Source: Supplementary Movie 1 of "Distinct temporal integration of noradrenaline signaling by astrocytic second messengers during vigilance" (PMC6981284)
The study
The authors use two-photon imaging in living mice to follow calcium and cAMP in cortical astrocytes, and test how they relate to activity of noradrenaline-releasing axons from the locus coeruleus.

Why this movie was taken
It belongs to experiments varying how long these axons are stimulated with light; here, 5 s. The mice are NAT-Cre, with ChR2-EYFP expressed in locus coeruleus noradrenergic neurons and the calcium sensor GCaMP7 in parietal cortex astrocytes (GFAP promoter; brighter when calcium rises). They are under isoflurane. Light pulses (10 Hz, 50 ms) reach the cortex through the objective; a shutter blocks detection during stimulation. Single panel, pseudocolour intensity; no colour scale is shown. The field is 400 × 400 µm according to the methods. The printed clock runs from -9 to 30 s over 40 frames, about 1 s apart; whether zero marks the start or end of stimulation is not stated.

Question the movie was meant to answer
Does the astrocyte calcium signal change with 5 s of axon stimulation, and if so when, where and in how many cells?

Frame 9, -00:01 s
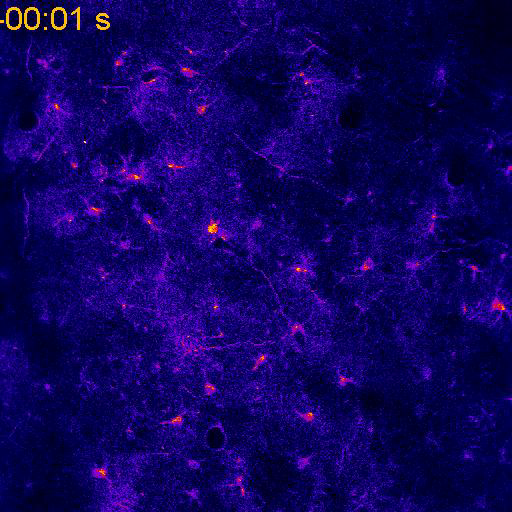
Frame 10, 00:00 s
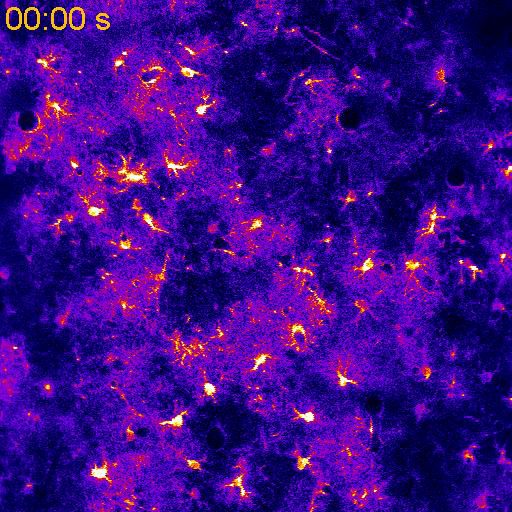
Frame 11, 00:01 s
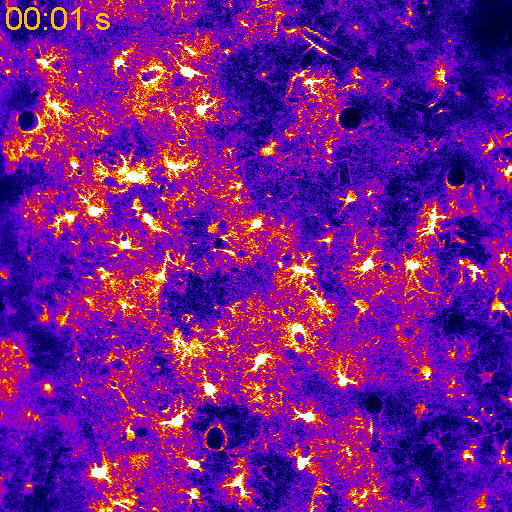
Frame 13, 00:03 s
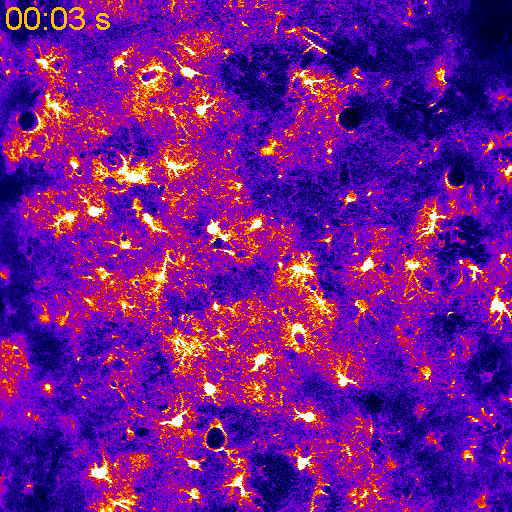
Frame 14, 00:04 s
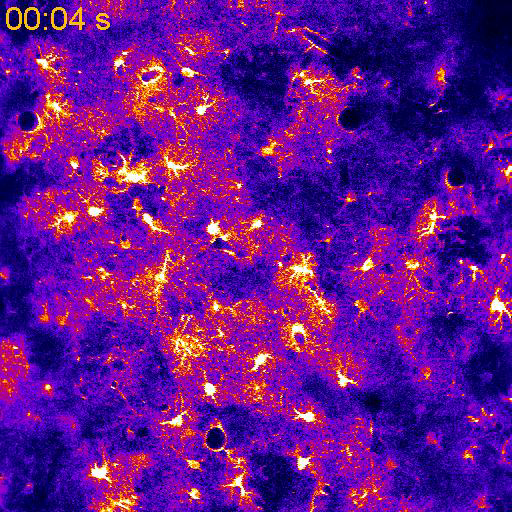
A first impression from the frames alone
The two brightest resting somata dip most strongly at 0 s, then join late. Seen: these somata, among the brightest at rest, are clearly dimmer at 0 s while most neighbours are high, and then rise to saturation over the next seconds. Other late territories dip less. Inference: a cell with raised resting calcium has room for a real fall, for example by net uptake into stores or extrusion before IP3-driven release starts, while quiet cells are already near the floor. If high resting calcium also biases IP3 receptors, it could link the dip to the delay. Fluorophore dimming by the light or a focus change could also produce the dip, and the nonlinear display may exaggerate it in bright cells.

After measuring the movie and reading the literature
Two bright cells dim briefly, cause unproven
In the first picture after the light pulses, two bright brain support cells look dimmer before brightening, but so do the other cells that had not yet responded, most equally bright cells respond on time, and nothing in this single recording shows that the dimming is a fall in calcium rather than an effect of the light, focus or recording.

No light-only or repeat trial exists for this experiment, and the one internal marker available gave little support, so the cause of the dip is untested.

What is seen is clear. Noradrenaline release normally raises astrocyte calcium, yet in the first frame after stimulation the central soma drops from 144 to 83 display units and the right-edge soma from 103 to 69, more than ten baseline standard deviations, before both approach saturation within about two seconds.

The proposed rule, that high resting calcium causes both dip and delay, fits poorly. The two somata rank first and fourth at rest. Only 12 of 102 bright sites are late; they are no brighter at rest than the rest (p=0.90), and 16 of the 20 brightest respond on time. All 12 late sites lie below baseline, seven clearly. Brighter late sites do dip proportionally more (rho -0.85, p=0.0005), which favours the first reader, but haze from responding neighbours and the display floor would give the same trend. Lines drawn through the other late sites predict deeper dips than the two somata show, and the deepest clear fractional dip is a dimmer spot. So these two are not special.

A loss of signal unrelated to calcium would explain a dip shared by everything not yet responding. The light shares the objective, and a shutter protects the detectors. With a cAMP sensor in Movie 2, 8 of 139 bright spots also fall in the first frame, although focus could explain those. Against this reading, only one of nine thin fibres, presumed to be calcium-insensitive EYFP axons, fades beyond control, and not after correction for nine tests. Its recovery over tens of seconds is suggestive, no more. The paper's 1-s traces show no dip, its fibres stay visible after stimulation, and a study of reversible dimming in a related sensor says GCaMPs lack fast photoswitching. A focus change remains open.

The source paper does not describe the dip. Fig. 1h starts at 3 s; Fig. 1n has some cells peaking below baseline; Fig. 2 shows no such fall with nLight. Supplementary Fig. 4 reports that resting GCaMP does not predict response size. The nearest other work links resting calcium to response amplitude in astrocytes, with no initial dip in the passages read.

I judge a light or acquisition effect about 60% likely, focus 20%, a true calcium fall 15%. Light-only trials with prazosin, read from the first frame, would decide.

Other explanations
(1) True calcium fall before release (about 15%). For: two dips >10 SD; larger fractional dips in brighter late sites, rho -0.85, n=12. Against: the two do not exceed the trend of the others; brightness does not predict lateness (p=0.90); GCaMP brightness mixes expression with calcium. (2) Transient focus change (about 20%). For: right soma area falls 105 to 82; Movie 3 shifts 1.3 px after PS with changed structures; fibre B fades and returns. Against: no xy shift in Movie 1; 12 of 12 late sites go down and none up; vessel outlines too noisy to decide. (3) Shutter or detector effect in one frame: included in the 60%. For: drop limited to frame 10, no trend with row (rho -0.12, p=0.71, n=12). Against: fibre B recovers over seconds, though that is one fibre. (4) Display alone (about 5%): order of values is real; black level inflates percentages.

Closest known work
Nearest: PMC7068654 (passages opened): in astrocytes, resting calcium predicts peak (positively) and amplitude (negatively), by lifetime and ratiometric imaging. Same variable; no initial dip or delay in the passages read. Left as new would be only a dip and delay tied to resting calcium, and the delay part is contradicted here. PMC6981284 (source): Supp. Fig. 4, basal GCaMP does not predict response size. PMC5987426 (passages opened): a cpGFP voltage sensor dims by two thirds in 470-nm light and recovers in about 1 min, but authors say GCaMPs do not show fast photoswitching, which counts against that mechanism. PMC4575167 (passages opened): GCaMP3/5/6 photoconvert, GCaMP1.6 bleaches, under long blue exposure. PMC6829896 (keyword search): nothing on reversible recovery found. EYFP reversible bleaching is general knowledge, not verified.

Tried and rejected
EYFP-axon control: failed as general evidence, 1 of 9 fibres. Single common factor from 7 dippers: not stable without the two somata (slope 0.53 to 0.36). My earlier claims that the five brightest dippers show no ordering and that (369,177) dips more are withdrawn. Detail slope in unresponsive areas: 0.73 in frame 10, 0.89 baseline, 0.80 frame 40; inconclusive. Vessel lumens do not fall (5.0 to 7.0) but sit near the display floor. Vessel outline focus test: too noisy. In-plane drift: excluded.

